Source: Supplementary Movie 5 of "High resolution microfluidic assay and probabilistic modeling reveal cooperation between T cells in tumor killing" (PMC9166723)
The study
The authors form single mouse B16 melanoma spheroids in Matrigel droplets (about 50 nl) held in a microfluidic chip. They merge each with a smaller droplet carrying cytotoxic T cells (CTLs) from OT-1 mice, which recognise an ovalbumin peptide, and follow T cell behavior and spheroid fate by time-lapse.

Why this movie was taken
It adds a fluorescent apoptosis reporter to the transmitted-light and T cell views of one droplet. Four panels show the same field, left to right: Phase (called bright field in the paper), CTL (GFP, green), Caspase-3/7 (reagent signalling caspase 3/7 activation, an early apoptosis marker; magenta here, called red in the description), and Merge. The spheroid is probably the ovalbumin-expressing B16-OVA line; the movie does not say. Widefield epifluorescence, 20x, single plane, so out-of-focus cells blur. The printed clock (h:min) runs from 00:00 to 15:30 over 32 frames, about 30 min apart. Scale bar 100 µm.

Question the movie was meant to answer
Where and when do CTLs and caspase signal appear relative to the spheroid, and does the spheroid's appearance change over time?

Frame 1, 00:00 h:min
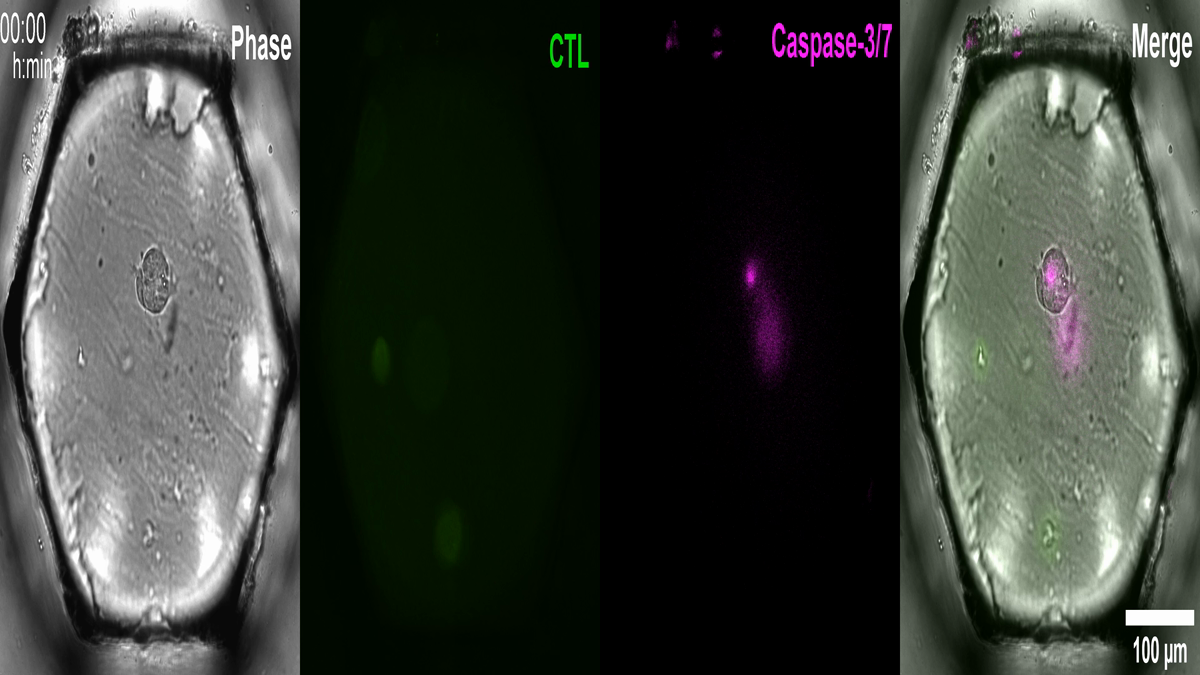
A small melanoma spheroid, roughly 50 µm across, sits in a Matrigel droplet with a few OT-1 cytotoxic T cells that must crawl through the matrix to reach it. OT-1 receptors recognise the ovalbumin peptide SIINFEKL on the MHC class I molecule H-2Kb. If the tumour cells present it, as B16-OVA cells would, contact normally triggers release of perforin and granzymes, and granzyme B activates caspase-3 directly and through mitochondria. Fas ligand offers a second route. The experiment asks whether T cell arrival precedes caspase activation and loss of spheroid structure.

At the start the spheroid is compact, with a sharp, continuous border, so its cells still hold together. No CTL is clearly touching it: two distinct GFP-positive cells, both blurred and so probably out of the focal plane, lie well away, the nearer on the order of 100 µm off. Yet caspase-3/7 signal is already present, as a small focus within the spheroid outline and a broader, diffuse patch just outside it. The focus is probably one or a few cells dying before visible T cell contact, from culture stress or ordinary turnover. The patch overlies a blurred dark body and may be dying cells or debris at another depth. Later killing must be judged against this baseline.

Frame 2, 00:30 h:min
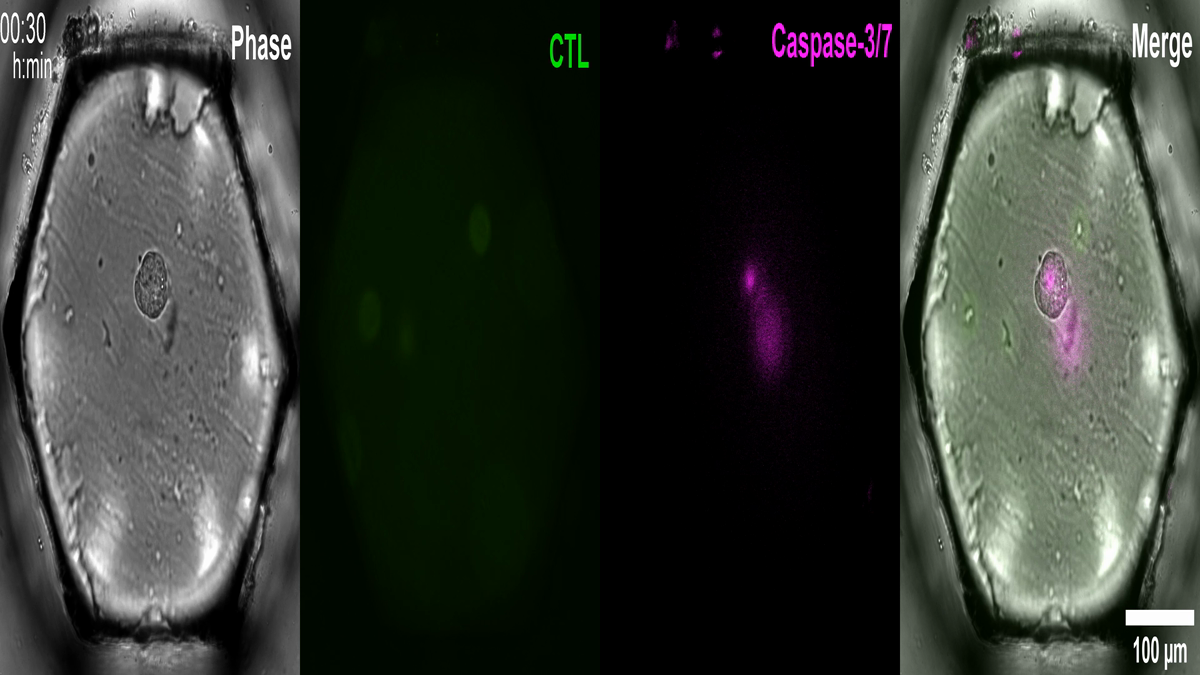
The CTLs are migrating through the Matrigel but have not visibly engaged the spheroid. Their positions have changed by tens of micrometres in half an hour, and one GFP-positive cell now lies roughly 35-40 µm from the tumour border. The cell seen earlier farthest away has left its spot, but 30 min gaps are too long to say whether it is this newcomer or whether another cell moved in from a different depth. A dimmer CTL on the opposite flank is stretched into an elongated, bent body, the polarised form T cells take when actin-driven protrusion pulls them through a matrix. Whether tumour chemokines guide them or they search at random cannot be told yet.

The tumour cells remain cohesive, and the spheroid's outline is slightly smoother, perhaps from cells settling together or a small focus change. The caspase-3/7 focus and neighbouring patch are essentially unchanged, supporting background death rather than CTL killing.

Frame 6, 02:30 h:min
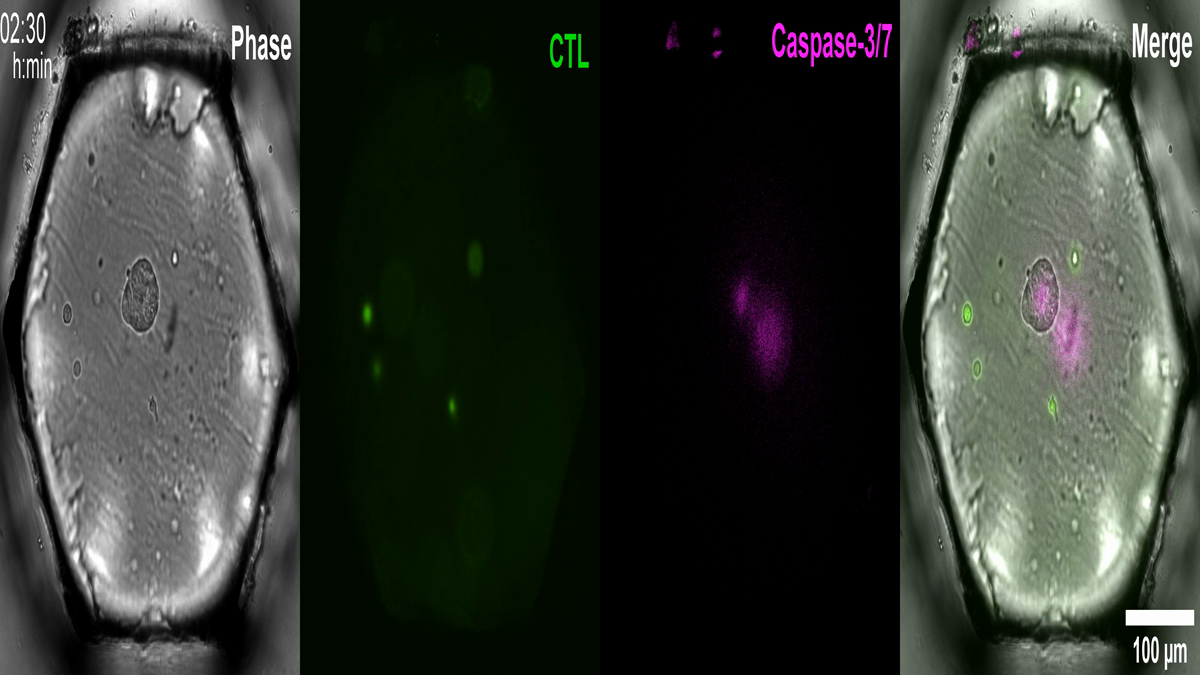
The CTLs are still patrolling the Matrigel: they come close to the tumour but none is seen settling on it. About ten GFP-positive cells were in view at 01:00, so my opening "few" was an undercount. They differ in position and number in every frame, probably because they crawl tens of micrometres per interval and cross the focal plane. At 01:00 and 01:30 a CTL, perhaps the same one, lay within roughly 10 µm of the lower border, but none was there at 02:00. A blurred CTL was then about as close to the upper pole, and gone by 02:30. A productive synapse usually arrests a T cell, so these look like passes without capture, though a brief contact between frames could be missed. With no accumulation at the tumour, the movement still fits random search.

The spheroid remains intact and its outline has widened by about a tenth, perhaps through growth or slight spreading, although a focus change could contribute. It has also crept about 20 µm through the gel since the start while specks in the droplet stayed fixed. No CTL had settled on it, so tumour cell motility or strain in the matrix is more likely than T cell pulling. Its caspase-3/7 focus travelled with it and has become dimmer and broader, as it would on slipping out of the focal plane, while the outside patch stays put. There is no sign of CTL killing yet.

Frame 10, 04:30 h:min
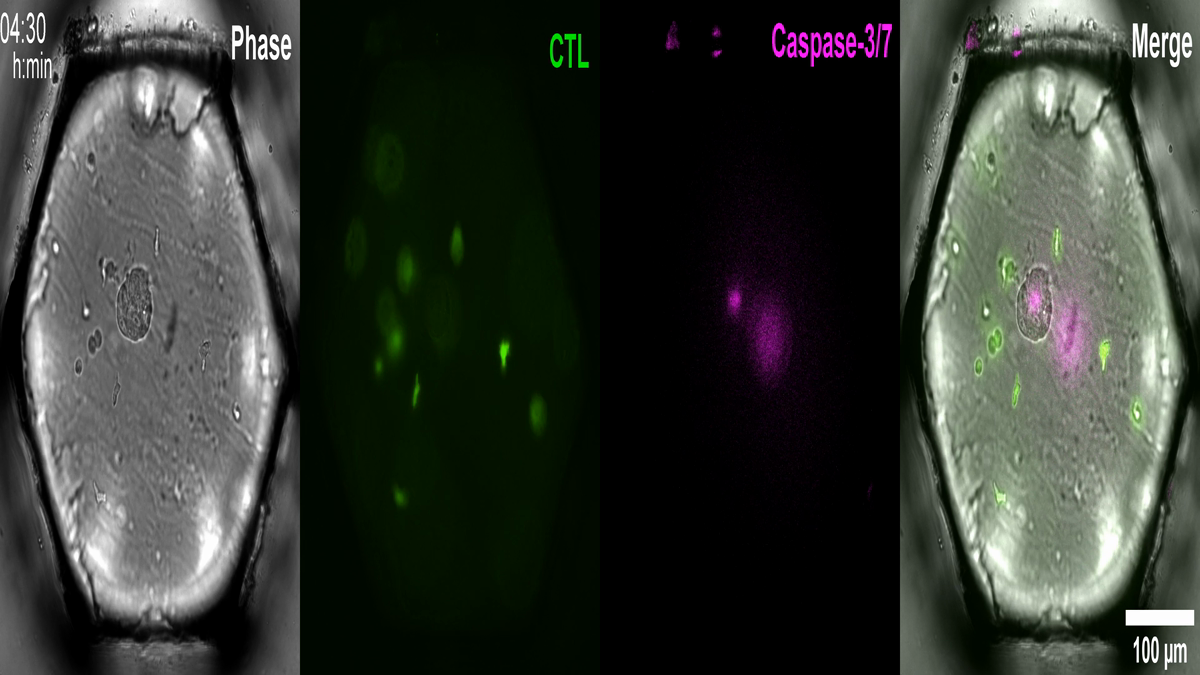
The CTLs are still approaching the tumour and moving on, but more of them are now near it. At 04:00 one lay within about a cell diameter of the lower flank, while two very blurred ones lay beside the margin at other depths. At 04:30 another lies roughly 10 µm off the upper flank, no closer than the earlier passes; its GFP is slightly blurred, so membrane contact is unproven, and one frame cannot show arrest. Search is also less uniform than I said: while others still crawl, one rounded CTL away from the tumour has kept its place since 02:00, and another beside it for the last hour.

The spheroid stays cohesive and has crept about 10 µm further in the same direction. This continues the movement seen before CTLs drew near, so it need not reflect T cell traction. Short thin processes now project from its upper border, probably tumour cell protrusions anchoring or probing the gel. Its caspase-3/7 focus moved with it, so it probably belongs to tumour cells, whereas the stationary outside patch is separate. The focus has brightened by about half since 02:30 and tightened, mostly by 04:00, while the patch rose by less than a tenth. It is interior and predates contact, so ongoing death or refocusing explains this better than a new CTL hit.

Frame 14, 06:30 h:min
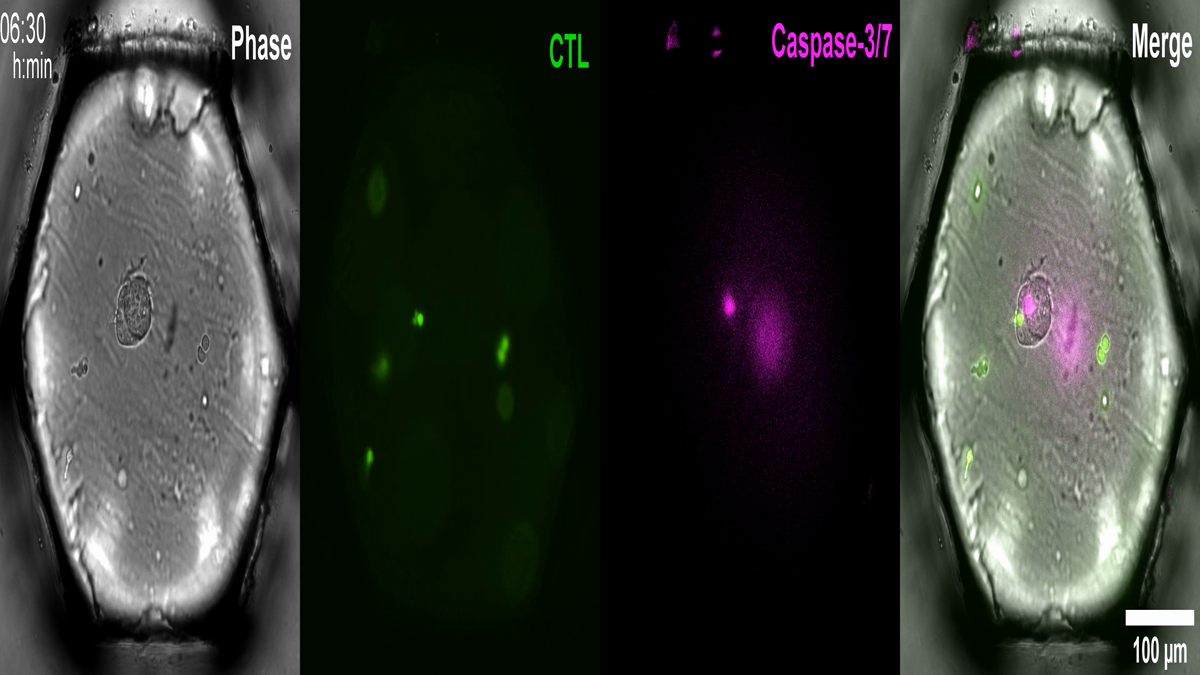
A CTL now appears to have captured a tumour target: GFP signal is at the lower flank of the spheroid at 05:30, 06:00 and 06:30. A blurred CTL was already within about 5 µm of that flank at 05:00 and overlaps it, still blurred, at 05:30; by 06:00 the signal is compact and bright at or just inside the outline, and it keeps its place at 06:30. This is probably one cell that crawled onto the tumour and into the focal plane, then stopped, as a T cell does when its receptor finds its peptide-MHC and it builds a synapse, though its identity across frames is inferred. The candidate at 04:30 on the upper flank was gone by 05:00, so that was only a pass. Other CTLs keep moving and do not gather.

The interior caspase-3/7 focus is about a third brighter than at 04:30, though no larger, and lies slightly nearer the CTL, roughly one to two cell diameters away. Granzyme-driven death of a neighbouring cell could add to it. However, the focus was already brightening before contact, and the detached patch beside the tumour, which no CTL holds, brightened by about a quarter over the same time. Part of the rise is therefore not specific to the contact, and causation is unproven. The spheroid remains cohesive, its border bulging slightly on the contacted side.

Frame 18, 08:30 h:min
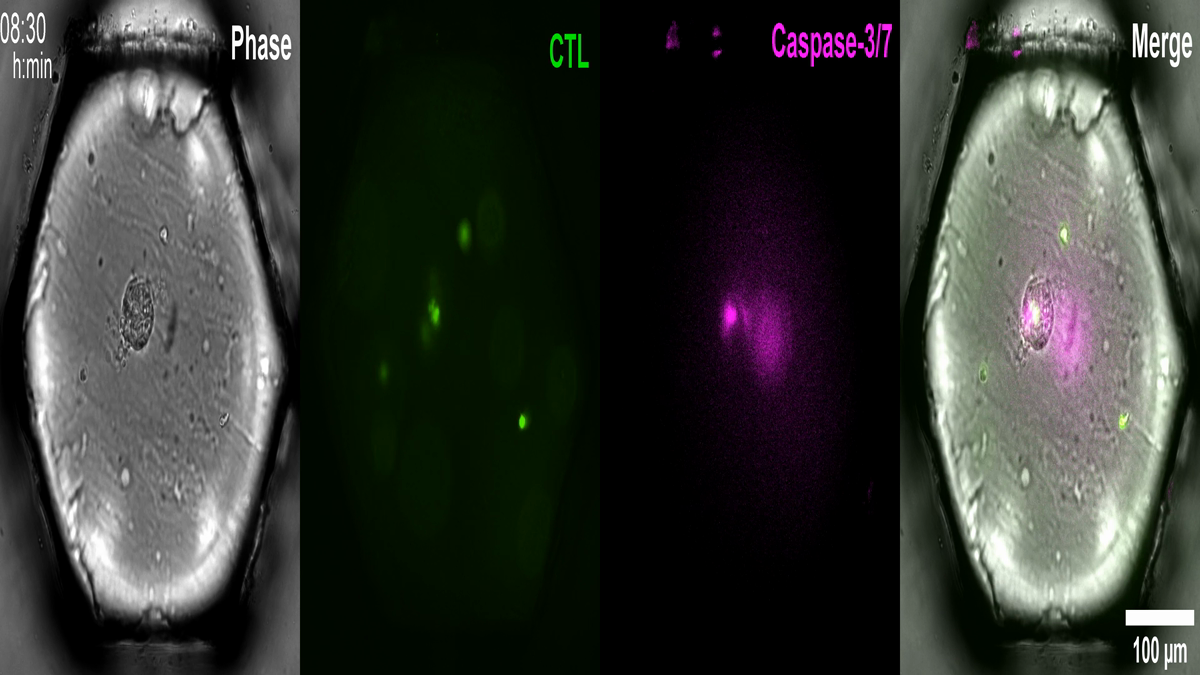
The tumour is now showing signs consistent with T cell-mediated killing. Caspase-3/7 activity, confined to one focus until 08:00, broadens by 08:30, with weaker signal reaching the opposite side of the spheroid. The tumour cells look darker and more granular, and small rounded fragments lie outside the lower flank, probably apoptotic blebs. The outline has narrowed by about a tenth, which fits shrinking cells and loss of the cell that bulged on that flank, though a focus change could contribute.

GFP signal persists at the tumour: held within about 10 µm on the flank until 07:30, at its lower end at 08:00, then overlapping the caspase focus at 08:30. If this is one CTL, it stayed in place for about an hour and a half and then crawled over or into the spheroid; a single plane cannot separate the two. Blurred GFP beside it from 07:00 suggests a second CTL at another depth, and total GFP on the tumour has about doubled since 05:30. Roughly three hours of contact precede the spread. That delay is plausible for this target: in 3D culture, over nine in ten single OT-1 contacts with B16F10/OVA cells were survived, and death usually followed several sublethal hits (PMC8410835). The order favours granzyme-driven death, but the pre-existing focus could also be expanding. Several CTLs passed nearby at 07:30 without staying, so directed recruitment remains unproven.

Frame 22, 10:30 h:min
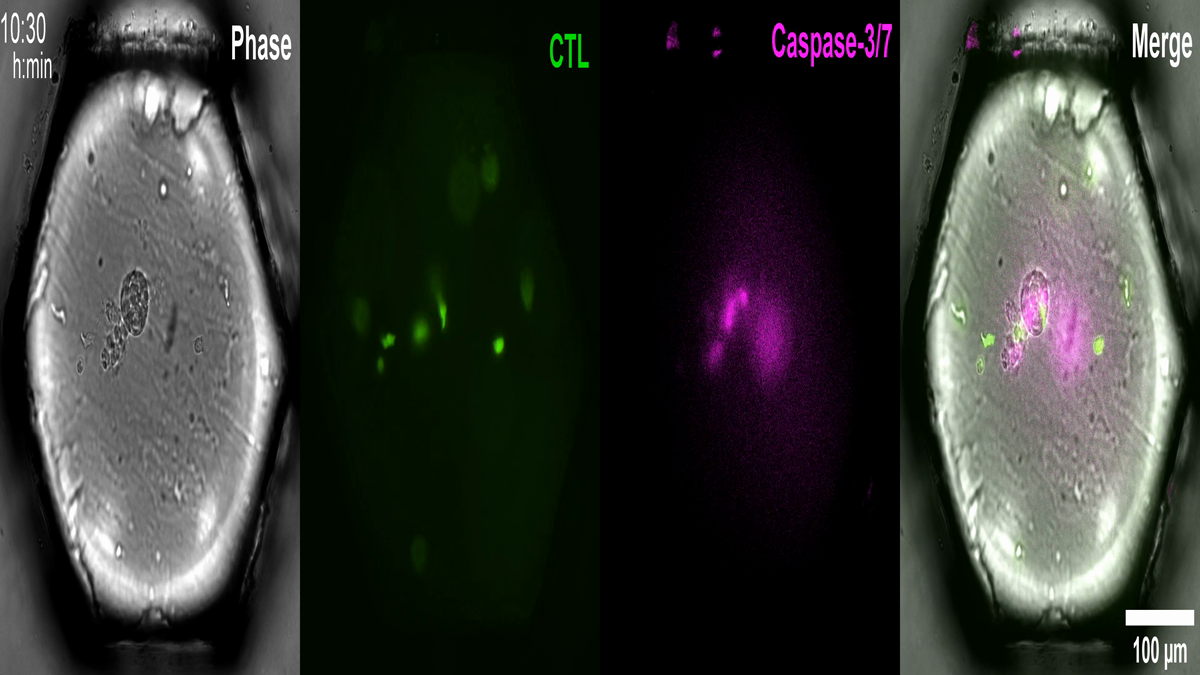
The tumour is breaking apart on one flank, as caspase-positive material separates from a body that stays cohesive. At 09:00 the signal forms a band along the lower flank plus a smaller focus inside; by 09:30 the band reaches into the protruding material, and at 10:00 a granular, caspase-positive clump stands apart. Executioner caspases cleave cytoskeletal and adhesion proteins, so dying cells probably round up, bleb and detach, perhaps helped by neighbours squeezing them out. The clump is too large to be only the blebs I proposed at 08:30; it probably includes whole dying cells.

CTLs are also accumulating on the tumour. GFP overlaps the main body in every frame, with a second, blurred signal at its upper flank at 09:30 and a second CTL where the clump joins the body at 10:00 and 10:30. The GFP on the tumour is now well over half again that at 08:30. Prolonged contact alongside spreading caspase activity strengthens the case for CTL killing, though the pre-existing focus could still contribute. More CTLs are in view nearby at 10:30, but one is the rounded cell that has kept its place since about 02:00, and others were absent from the plane half an hour earlier. Accumulation could therefore reflect chance arrival followed by retention, and directed recruitment remains unproven.

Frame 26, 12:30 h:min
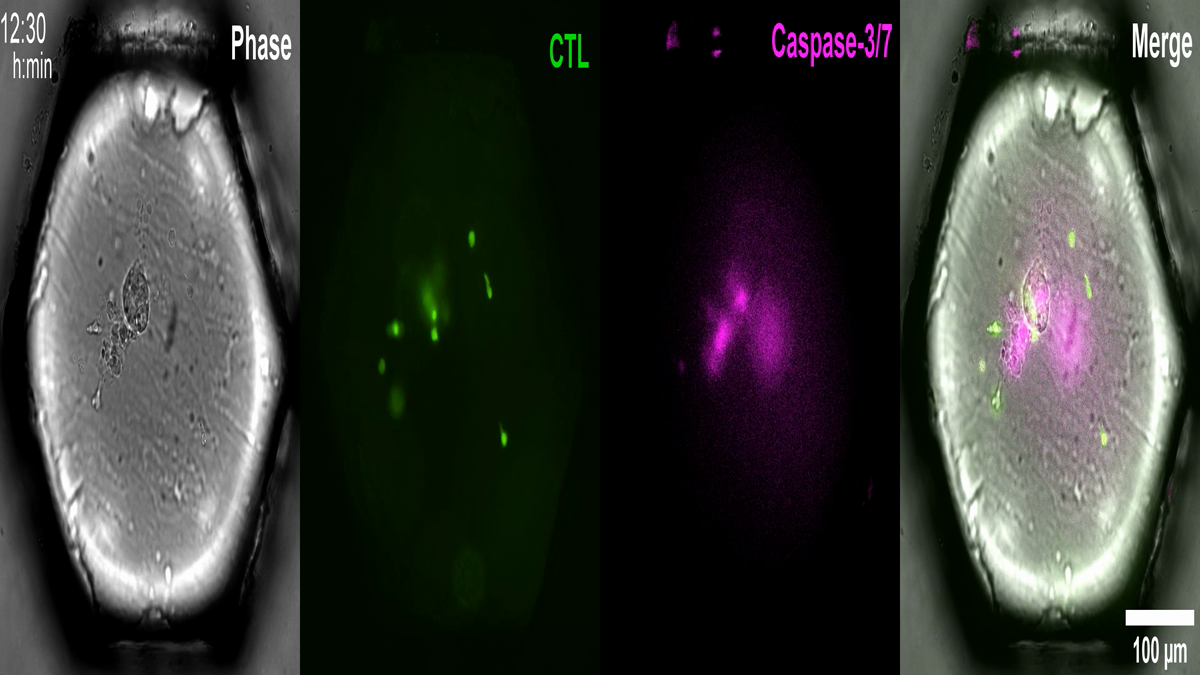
The CTLs now remain on the tumour as the damaged side keeps dying. Two or more GFP signals lie along the spheroid in every frame, mostly at its lower end where the dying clump joins it, with blurred GFP over the upper body from 11:00. Total GFP on the tumour has grown by about 60% since 10:30, though the field as a whole holds no more, so CTLs have joined it. This fits retention by antigen contact and repeated killing, although other CTLs still roam. Other work shows that OT-1 CTLs engaging antigen draw in more through CCL3 and CCL4 (PMC7669268), but nothing here reports chemokine.

Caspase-3/7 activity forms a nearly continuous band from body to clump by 11:30. By 12:30 it is strongest in the clump, which looks looser and more granular, as expected when dying cells lose adhesion and fragment. Faint small vesicles also lie beyond the upper pole, so that end may be shedding too. The main body keeps a smooth border and a smaller focus, so many of its cells probably still adhere.

The small rounded CTL that has kept its place since about 02:00, now roughly 30 µm from the clump, carries a caspase signal that is visible by 11:00 and climbs steadily. Its GFP stays level and brighter CTLs nearby lack the signal, so bleed-through is unlikely: this CTL is probably dying, and its "parking" may not have been surveillance.

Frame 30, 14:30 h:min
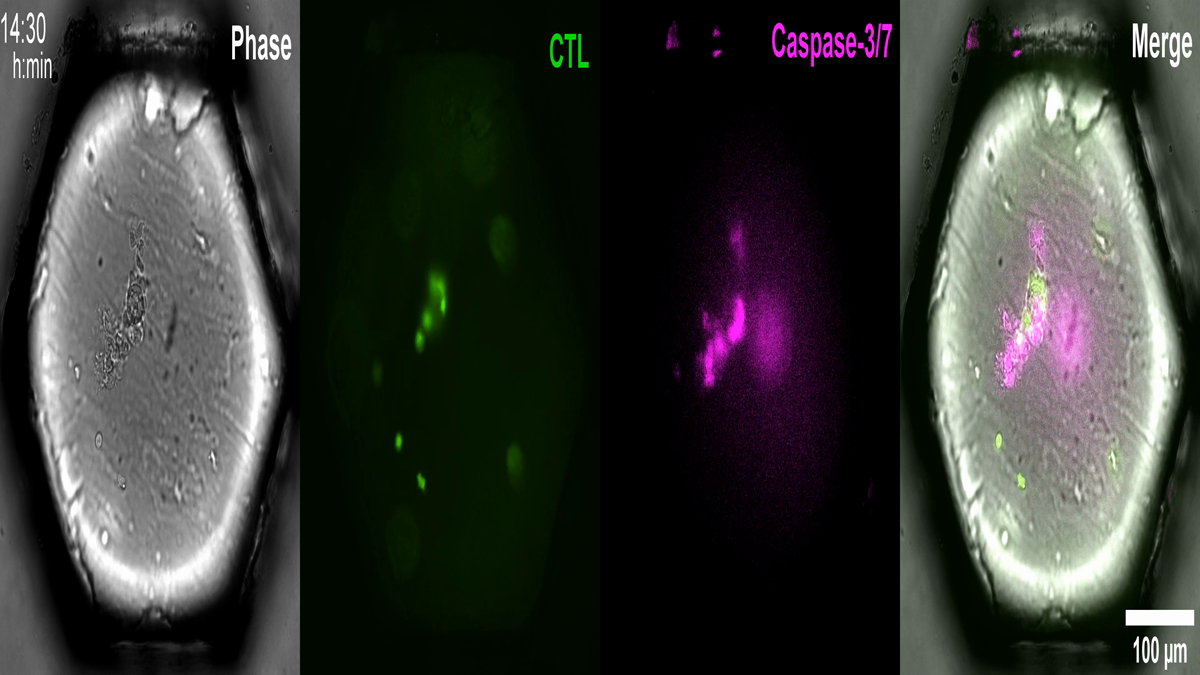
The spheroid is now coming apart from both ends, and the cohesive core I described at 12:30 is failing. Granular material at the upper pole becomes distinct by 13:00, when it is already weakly caspase-3/7-positive, and its signal strengthens through 14:30. The body shrinks behind its smooth border until 14:00, while pieces string out from its upper end. By 14:30 it is a narrow, granular remnant with little continuous outline, as expected when apoptotic cells shrink, bleb and lose adhesion.

Caspase activity also roughly doubles where the body joins the lower clump, rising most sharply between 13:00 and 13:30, while it weakens within the body itself, perhaps because dying cells are leaving it. GFP stays on the body throughout and keeps rising, and by 14:30 several CTL signals run from it into the clump. This sustained overlap fits serial killing by retained T cells, though a single plane cannot show individual hits, and self-propagating damage may add to it. Other CTLs remain well away.

The small caspase-positive CTL reaches its strongest caspase signal at 13:30 to 14:00. By 14:30 it has slid by less than 10 µm, and its GFP and caspase signals have both dropped by about half or somewhat less. That fits a dying cell losing its contents, but the joint fall could equally come from defocus.

